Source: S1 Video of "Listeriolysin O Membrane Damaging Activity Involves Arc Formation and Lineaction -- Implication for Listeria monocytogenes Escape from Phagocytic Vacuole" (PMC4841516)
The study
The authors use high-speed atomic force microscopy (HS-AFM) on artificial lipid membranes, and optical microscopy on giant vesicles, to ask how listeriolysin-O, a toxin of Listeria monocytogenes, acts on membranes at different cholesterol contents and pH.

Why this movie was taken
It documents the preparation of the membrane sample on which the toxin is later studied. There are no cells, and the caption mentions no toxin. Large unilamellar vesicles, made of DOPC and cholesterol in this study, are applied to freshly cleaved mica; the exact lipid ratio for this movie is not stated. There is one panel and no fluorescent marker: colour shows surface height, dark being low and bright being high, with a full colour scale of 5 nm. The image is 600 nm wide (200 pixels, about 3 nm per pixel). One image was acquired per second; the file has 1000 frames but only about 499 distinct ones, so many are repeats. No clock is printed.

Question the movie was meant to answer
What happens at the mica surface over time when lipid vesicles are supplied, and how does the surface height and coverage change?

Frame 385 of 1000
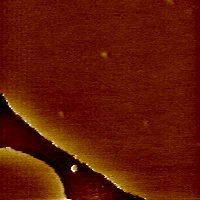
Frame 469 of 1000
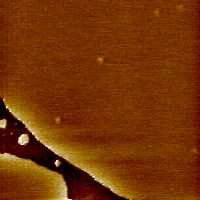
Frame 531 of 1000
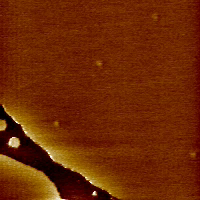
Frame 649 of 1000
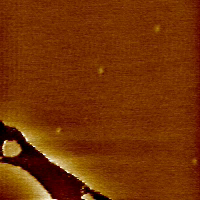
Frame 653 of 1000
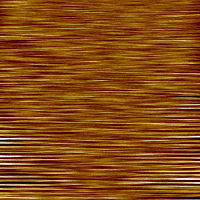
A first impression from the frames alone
The gap stops closing although islands keep forming and fusing into its walls. Frames: referred to the two stable bumps, both gap walls hardly move after about frame 385. The far-side crest keeps nearly the same offset from the lower-left bump in frames 385, 895 and 921, to about 10-25 nm. The main edge nearest that bump is only about 20 nm farther out at the end than in frame 58. Meanwhile many islands form and vanish into the walls. When frame 921 brings the upper flank of the main patch back into view, it lies within about 10 nm of its frame 1 position, while the segment just below it is about 50 nm farther out. The lipid gain is therefore local, and much of the apparent filling of the view is slow drift: the bumps shift about 140-150 nm along the slow-scan direction from frame 1 to 895, before the sudden scan shifts. Inference: coverage may reach a dynamic balance in which arriving lipid is passed along the edges out of view, returned to solution or removed by the probe, rather than the gap closing steadily.

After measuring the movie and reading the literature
Bilayer gap pauses, then resumes closing
Once sample drift is removed, the bare gap between two lipid sheets in one movie barely narrows for part of the recording although lipid islands keep appearing and merging into its walls, but it then starts closing again, so the claim that it stopped holds only for a while.

The movie shows two lipid sheets facing each other across bare mica, with small lipid islands appearing between them. The reader claimed that, after correction for drift, the gap stops closing after frame 385 although islands keep merging into its walls, and suggested a dynamic balance.

What speaks against this comes first. In a fixed region registered on the bumps, exposed mica falls about 10% between frames 385 and 545, stays flat to about 711, then loses a further 25% by 911, nearly as fast as in frames 255-380. This is the reader's own refuting condition. The gap beside the bump narrows from 69 to 45 nm. So one gap in one movie pauses; it does not stop.

Much of the rest holds. Two bumps keep their separation from frame 9 while drifting about 156 nm. Raw mica in view falls 67% from 385 to 911 but only 36% in the fixed region, so drift exaggerates filling. The walls are flat for long stretches and move in jumps, and part of the far crest retreats by about 20 nm. The main wall ends only about 15 nm beyond its frame 59 position, and the upper flank is nearly unmoved.

Is merged lipid passed on along the edges? I tested all 18 tracked island ends of 450 nm2 or more. The answer is not a general yes: local mica gain at 20-30 frames exceeds the no-event range in only 1 of 18, and that island was too small to explain it. The test is weak because most islands are smaller than the noise, and some ends are tracking losses. Of three large events that can be judged, two lose cover. After frame 723 a merged island forms a protrusion that retracts over about 15 images, and exposed mica returns to 13,059 nm2 from 9,225, against 13,302 before. After frame 323 mica rises by about 1,100 nm2, fading by 32-42 frames. After frame 429 there is no loss.

Retraction and straightening are seen. Line tension as the cause, and the fate of the lipid, are inferred. Two rivals remain open: the probe, since published AFM work shows the tip gathering DOPC on mica and the newly revealed strip is mostly island-free; and reshaping of patches out of view. A scan pause or larger field is needed, and neither exists here. The other two movies opened cannot replicate the result.

The source paper gives the movie one sentence and a caption, and none of Figs 1-4 and 7 shows it. Gaps, patch merging and tip gathering are known. What remains new is a drift-corrected pause and restart in a single gap: modest, with no replicate.

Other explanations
(a) Probe-driven rearrangement, about 0.25: PMC3588056 Fig. 2 reports the tip gathering DOPC on mica into larger patches with the spaces between them growing (text). For: the same area is scanned continuously, and frames 915-925 reveal largely island-free mica just left of the long-scanned view. Against, weakly: the protrusion retracts toward a straighter wall. The needed test, pausing or enlarging the scan, was not done and cannot be done here. (b) Merging or reshaping of patches outside the view, about 0.15: would explain sudden retreats without a visible fusion; not testable in a 600 nm field. (c) Steady-state coverage, about 0.05: contradicted by resumed closing. (d) Lipid returning to solution, about 0.05: no test possible. (e) Registration or segmentation artefact, about 0.05: rigid bump separation and threshold shifts speak against it.

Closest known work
Nearest: PMC3588056 (passages read): partial DOPC coverage on mica rising with incubation in separate samples, and tip-induced gathering with growing spaces. Same lipid, support and rival process; it does not follow one gap with islands merging. PMC9097520 (passages read): polymer patches keep a stable gap of about 100 nm until heated, whereas lipid patches merge; here the patches are lipid, islands fuse readily and closing resumes. PMC11869362 (passages read): patch-merging fronts on silica at about 1.4 um/s and the energy cost of patch rim; no stalling described in what I read. Other hits: titles and openings only. Left as new: only the drift-corrected time course of one gap, with a pause and a restart.

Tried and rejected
The event-wise mass balance over 18 island ends did not support general loss of merged lipid, so that claim was cut to 2 of 3 large events. At least the frame 235 end is a tracking loss: the island is still visible at 247. First gap segmentation leaked into the sheet interior and was replaced with a border-eroded one, 0 leaks. Third bump lost after about frame 430 and automatic lower-left bump lost after 913, the latter re-found in a check. Summed island growth misses islands cut by the border, so lipid supply and wall advance could not be balanced over the plateau. Registration was not extended past 925.

